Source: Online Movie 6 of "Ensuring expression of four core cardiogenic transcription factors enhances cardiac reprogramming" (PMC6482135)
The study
The authors use retroviruses to express heart transcription factors in mouse embryonic fibroblasts, aiming to turn them into induced cardiomyocyte-like cells (iCMs). They compare three factors, Gata4, Mef2c and Tbx5 (GMT), with four, GMT plus Hand2 (GHMT), and test what structures and functions the cells develop.

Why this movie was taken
It is one of two live movies of the GMT condition (Online Movies 5 and 6); Online Movies 7 and 8 show GHMT. The fibroblasts come from Titin-eGFP reporter knock-in mice and are filmed two to three weeks after transduction. Green is eGFP inserted in the sarcomeric protein titin, at an exon that places it at the M-band of the sarcomere; it is not a calcium reporter. The vectors also carry mCherry and tagBFP, but only green is seen here. Single panel, 30 frames, 512 by 512 pixels. Frame interval is not stated and no clock or scale bar is printed; the microscope used for this movie is not stated.

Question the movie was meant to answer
How is Titin-eGFP arranged in living GMT-transduced cells, and do the labelled structures move without stimulation or stay still?

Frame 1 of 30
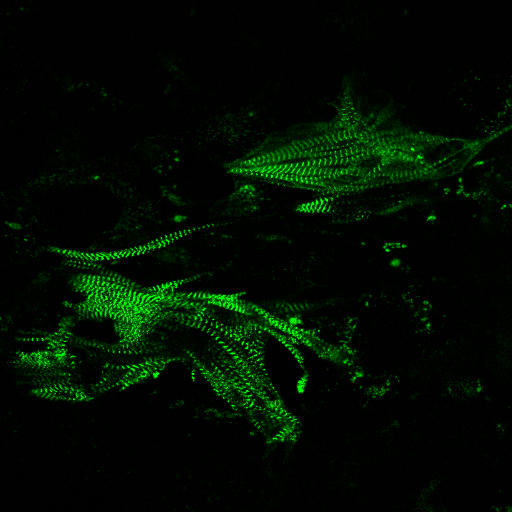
These fibroblasts carry the GMT factors, which can switch on heart muscle genes, and some have gone far enough to build sarcomeres. Titin spans each half-sarcomere from Z-disc to M-band, acting as a molecular spring and helping to hold the thick filaments centred. With eGFP at the M-band end, each stripe should mark the middle of one sarcomere, so stripe spacing reports sarcomere length. In working cardiomyocytes, a calcium rise frees actin for myosin, the sarcomeres shorten and the stripes draw together, then spread again on relaxation. The movie tests whether these cells do this unprompted.

Assembly is already advanced but uneven. A spindle-shaped cell has long myofibrils converging on its tapered tip, with stripes partly aligned between neighbours. A branched cell, or several overlapping ones, sends myofibrils in different directions, from well-registered sheets to disordered, dotted regions, so its force would not share a single axis. A slender striated bundle runs separately beside it. Surrounding cells show only scattered puncta, perhaps titin not yet incorporated, degraded protein or autofluorescence, which fits the patchy conversion known from reprogramming.

Titin order shows that contractile scaffolding exists, but not that calcium handling is coupled to it; one frame cannot tell beating from rest.

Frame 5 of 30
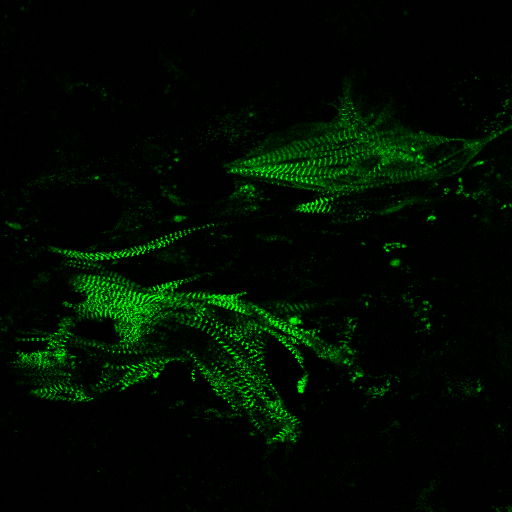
The spindle-shaped cell twitches once. In frame 3 the stripes of its upper myofibrils slant steeply, and by frame 4 they are back on their earlier curve. The myofibril ends at the tapered tip are pulled toward the cell's middle by about a quarter of a stripe spacing, while the opposite end is drawn slightly the other way, toward the tip. Both ends converging is what active shortening would produce, and drift or refocusing would not. The branched cell, the slender bundle and the surrounding puncta show no matching shift. The tip attachment therefore seems to give a little under load rather than holding rigidly.

The slant could come from myofibrils shearing past one another, or from line scanning while the cell moved. By frames 4 and 5 the stripes and both ends have returned to their starting positions, so relaxation looks complete.

A single excursion does not establish beating; it needs to repeat. In the branched cell, well-registered sarcomeres show no clear shortening so far. Weak calcium release or missing pacemaking could explain that, but titin cannot distinguish them.

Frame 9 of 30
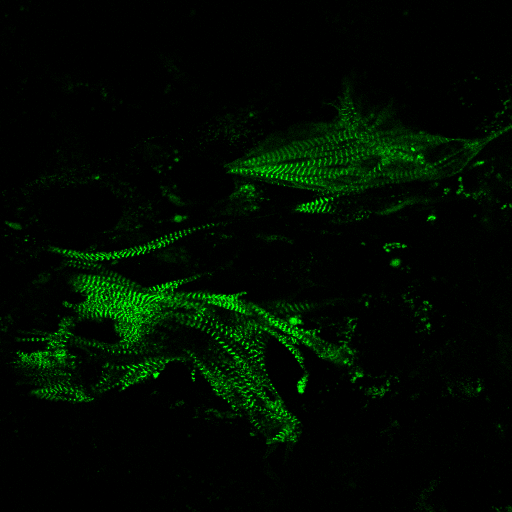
The spindle-shaped cell contracts again, so repeated, unprompted twitching now looks more likely than a single accident. In frame 6 the M-band stripes of its middle myofibrils lean into long oblique lines, and by frame 7 they are upright again. As at frame 3, the myofibril ends at the tapered tip are pulled inward and the opposite end is drawn toward them, the sign of a cell shortening between its attachments.

The slant falls in different myofibrils from those at frame 3. That probably means a twitch shorter than one frame was caught at another point in the line scan, so the slant is put down mainly to scanning rather than to myofibrils shearing. The short striated segment just beneath also shortens in frame 6, by about 3%, and recovers by frame 7. It may contract itself or be pulled by the cell above. One lower arm of the branched cell shifts faintly in the same frame, while its well-registered sheet and the slender bundle stay still.

The trigger is probably a brief calcium rise, though titin cannot show it. The scan probably spends only about a tenth of each frame on the moving myofibrils, so many twitches could be missed and rhythm remains unknown.

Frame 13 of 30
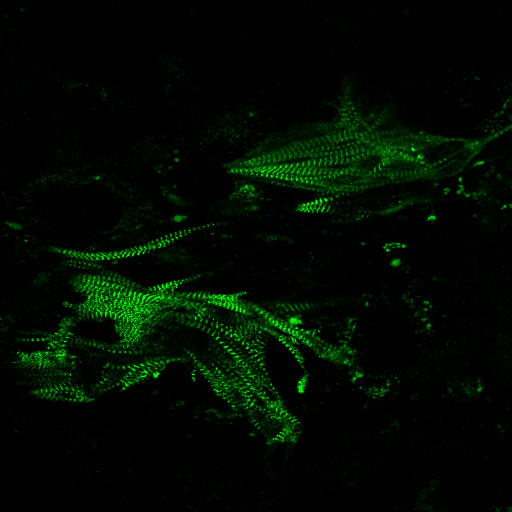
The spindle-shaped cell shows no clear twitch over this interval, but the short striated segment beneath it shortens again. In frame 13 this segment contracts by about 3% and its stripes are back in place nearby in time, as they were just before, in frame 12. The spindle-shaped cell's M-band stripes keep their curve and shift only faintly in that frame, without the long oblique leaning seen at frames 3 and 6. Either the segment can contract without a full twitch above it, or the cell above twitched after the scan had already passed its myofibrils.

A lower arm of the branched cell also shifts slightly in frame 13, by a small fraction of a stripe spacing, too little to tell its own shortening from a pull by a neighbour. The well-registered sheet and the slender bundle hold their stripe positions and spacing. Their quiet fits lattices at a steady length, whether relaxed or under constant tension, which titin position alone cannot separate.

No slant at frames 9 or 12 argues against an exact three-frame rhythm, but other regular rhythms could still slip between scan passes. The myofibrils neither assemble nor come apart, as expected if the recording is short: titin in cardiomyocyte sarcomeres exchanges over hours (PMC11651650).

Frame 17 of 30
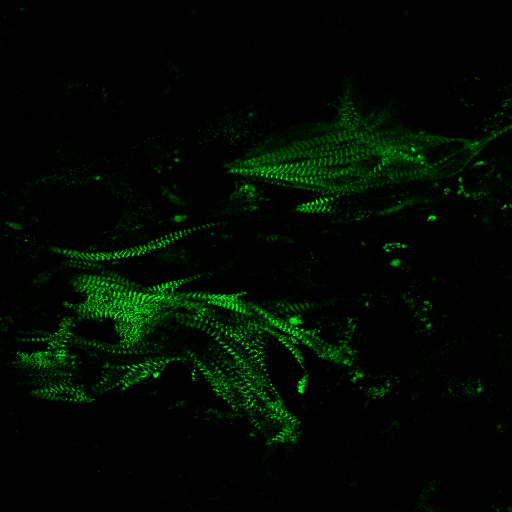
The branched cell moves for the first time clearly, while the spindle-shaped cell rests. In frame 14 the myofibrils along its long diagonal arm slip toward the well-registered sheet by roughly a tenth of a stripe spacing, and by frame 15 they are back. The sheet itself and the neighbouring arm scanned at the same moment stay put, so scanner jitter does not explain it. Other sarcomeres in series may have shortened and pulled this stretch along, or an overlapping cell may have tugged it. The movement is far smaller than the spindle-shaped cell's twitches, as might be expected if force spread over several directions largely cancels.

The spindle-shaped cell's M-band stripes keep their curve toward the tip, with no leaning like that at frames 3 and 6. The short segment and slender bundle also hold their spacing.

Sporadic firing could explain this cell's quiet, but a twitch lasting less than a frame would usually fall while the scan is elsewhere, so the quiet says little about its rhythm. The branched cell's sarcomeres can no longer be called silent; whether calcium triggers their movement is not reported here.

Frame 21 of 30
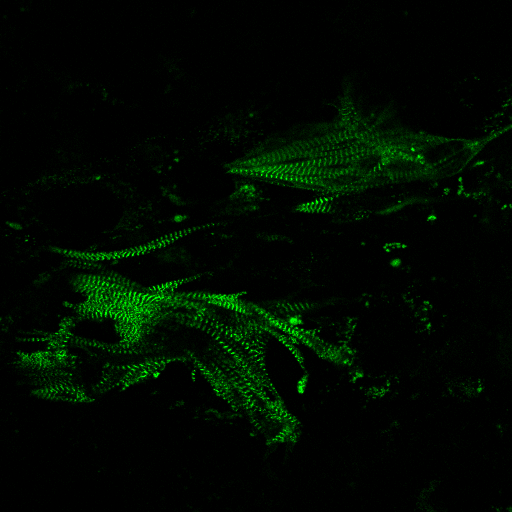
The spindle-shaped cell remains at rest, while the branched cell shows only faint, local movement. The spindle-shaped cell's M-band stripes keep their curve, with no oblique leaning and no inward pull of the tip like that at frames 3 and 6. In frames 18 and 21 a lower arm of the branched cell shifts slightly, by up to about a sixth of a stripe spacing, while its well-registered sheet, the slender bundle and the short striated segment keep their spacing. Activity there is probably weak and confined to a few myofibrils, or passed on from an attached neighbour.

The quiet period since frame 6 is much longer than the gap between the spindle-shaped cell's two twitches. That fits rare spontaneous calcium release, but also a regular beat that mostly falls while the scan is away from this cell, so steady pacemaking is neither shown nor excluded. Titin cannot tell these apart.

The striations grow steadily dimmer, most likely from photobleaching. The stripes keep their arrangement as they fade, so there is no sign that sarcomere breakdown caused the quiet.

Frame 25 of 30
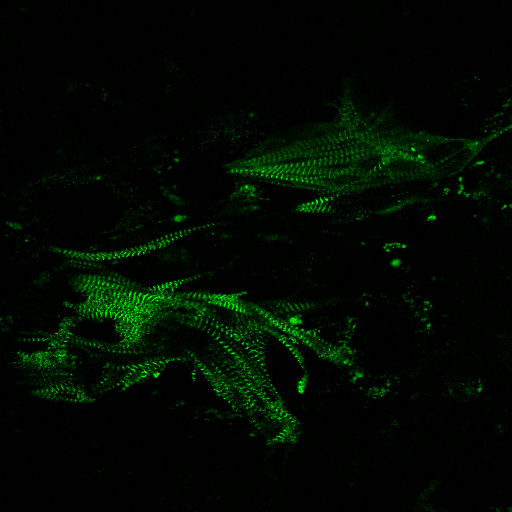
The spindle-shaped cell twitches again after a long quiet spell. In frame 24 the M-band stripes of its middle and lower myofibrils lean into long oblique lines from near the tapered tip toward the cell's middle. The lower myofibril ends at the tip are pulled inward by about a third of a stripe spacing, and by frame 25 the stripes and the tip are almost exactly back. The opposite end is drawn slightly the other way, so the cell again shortens between its attachments.

The short striated segment beneath shortens by about 4% in frames 23 and 24. It does so in frame 23 without a visible twitch in the cell above, which suggests either its own contraction or a twitch that began after the scan had left that cell. In frame 22 parts of the branched cell's lower and long arms shift faintly, while its well-registered sheet and the slender bundle stay still.

This third excursion makes a disturbance at the start of imaging a poor explanation for the twitching. The recovery suggests brief myosin-driven shortening followed by relaxation, probably triggered by spontaneous calcium release. The uneven gaps do not settle the rhythm, because most brief twitches would fall between scan passes.

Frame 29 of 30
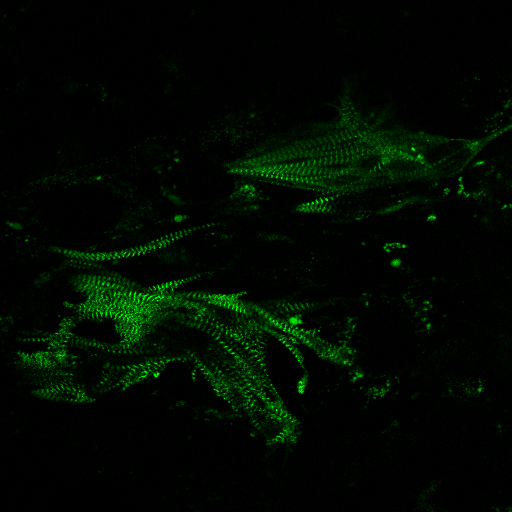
The spindle-shaped cell keeps moving after its third twitch, now more gently. In frames 26 and 27 its upper and middle myofibrils sit displaced toward the tapered tip by about a fifth of a stripe spacing, with little of the oblique leaning that marked the twitches, and by frame 28 they have come back. In frame 29 the upper myofibrils near the flank projection shift the opposite way, by up to nearly half a spacing. The tip itself scarcely moves this time.

A displacement with nearly the same pattern in two successive frames is unlike a twitch shorter than one frame. It may be a slower contraction of sarcomeres on one side stretching those on the other, or a pull transmitted through the projection by a neighbour. Either way the cell has not settled into simple rest, and the reversal in direction shows that the upper myofibrils can be pulled both ways without losing their stripe order, as expected of an elastic lattice in which titin probably contributes restoring force.

The well-registered sheet and slender bundle keep their spacing, and the branched cell's long arm shifts only faintly in frame 27. Which signal drives the slower movement cannot be read from titin.

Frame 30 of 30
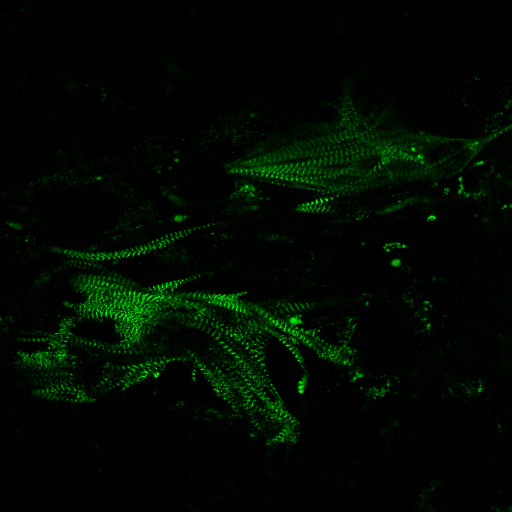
The spindle-shaped cell ends the recording settling back from its last movement. Its upper myofibrils, displaced at frame 29, return most of the way by frame 30, while its middle and lower stripes and the tapered tip hold position. The slender bundle and branched cell keep their patterns.

Across the movie, titin marks sarcomeres in several cells or bundles, but they use them unequally. The spindle-shaped cell twitched strongly at frames 3, 6 and 24, with its ends drawn together, and shifted more slowly at frames 26, 27 and 29. The short segment beneath it shortened by a few percent at frames 6, 13, 23 and 24. Parts of the branched cell moved faintly, most clearly at frame 14, while its well-registered sheet and the slender bundle never visibly shortened. Assembly and activity are therefore separable, even within one cell or cluster.

The still sarcomeres may be unexcited, poorly coupled or held by balanced tension, and titin cannot distinguish these. Without a known frame interval no beat rate can be given, and most brief contractions probably fell between scan passes. One field also cannot show how common beating is under GMT.

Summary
GMT factors have driven some fibroblasts to build sarcomeres. Titin links Z-disc to M-band, and its M-band eGFP marks the middle of each sarcomere. From frame 1, a spindle-shaped cell carries long myofibrils converging on its tapered tip, a branched cell (or overlapping cells) mixes well-registered sheets with dotted, misaligned regions, and slender and short striated bundles lie nearby. Other cells show only puncta.

The spindle-shaped cell twitched at frames 3, 6 and 24: its stripes leaned into oblique lines, the myofibril ends at its tip were pulled inward by about a sixth to nearly half of a stripe spacing, its far end was drawn the other way, and all recovered by the next frame. Brief myosin-driven shortening during the line scan would explain this. At frames 26 and 27 its upper and middle myofibrils shifted more slowly, and at frame 29 the upper ones moved back the opposite way. The short segment beneath it shortened by 3 to 4% at frames 6, 13, 23 and 24. Parts of the branched cell moved faintly, most clearly at frame 14. The well-registered sheet and slender bundle showed no clear shortening. The trigger is probably spontaneous calcium release, which titin does not report. The striations dimmed, most likely by photobleaching, but the lattice neither visibly grew nor came apart.

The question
The movie answers the arrangement part clearly. Titin-eGFP forms regular M-band stripes along myofibrils in several GMT cells or bundles, with order varying between and within them (frames 1, 9, 17, 25 and 30).

It also shows that some structures move without evident stimulation while others stay still. The spindle-shaped cell moved most, the short segment and parts of the branched cell less, and puncta stayed in place, which rules out stage drift. The rhythm is not answered. The scan probably spends only about a tenth of each frame on the moving myofibrils, so sporadic twitching and regular beating that is mostly missed fit equally well, and the unknown frame interval rules out a beat rate. One field cannot represent GMT cells generally. In other work, GMT was enough to induce sarcomere proteins, while adding Hand2 raised the number of cells with contractile structure and function (PMC6800441); well-built sarcomeres with patchy movement fit that.

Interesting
1. The short segment shortens at frames 13 and 23 without a visible twitch in the spindle-shaped cell above it. It may contract on its own, or the larger cell may have twitched after the scan had passed. The shortening is fairly certain; the cause is unknown. Faster imaging of both together, with a calcium reporter and connexin-43 staining, could separate shared triggering, a mechanical pull and independent beating.

2. The branched cell's myofibrils run along several axes, and its movements are local and small, while the spindle-shaped cell with one main axis shortens clearly. Forces pulling in several directions may cancel, or the branched cell may simply be weakly triggered. The difference in movement is clear, though overlapping cells could contribute; the mechanism is a guess. Electrical pacing, and growth on micropatterned lines, would test it.

3. Cells beside the striated ones contain only puncta. Some of the brightest puncta fade by less than a tenth over the movie, while stripes of similar brightness fade by about a quarter to two fifths, so some may be autofluorescent material rather than Titin-eGFP. Early or failed assembly and titin breakdown remain possible for the rest. Non-reporter GMT cells would control for autofluorescence; co-staining for Z-disc and lysosomal markers, plus filming over days, would separate the others.

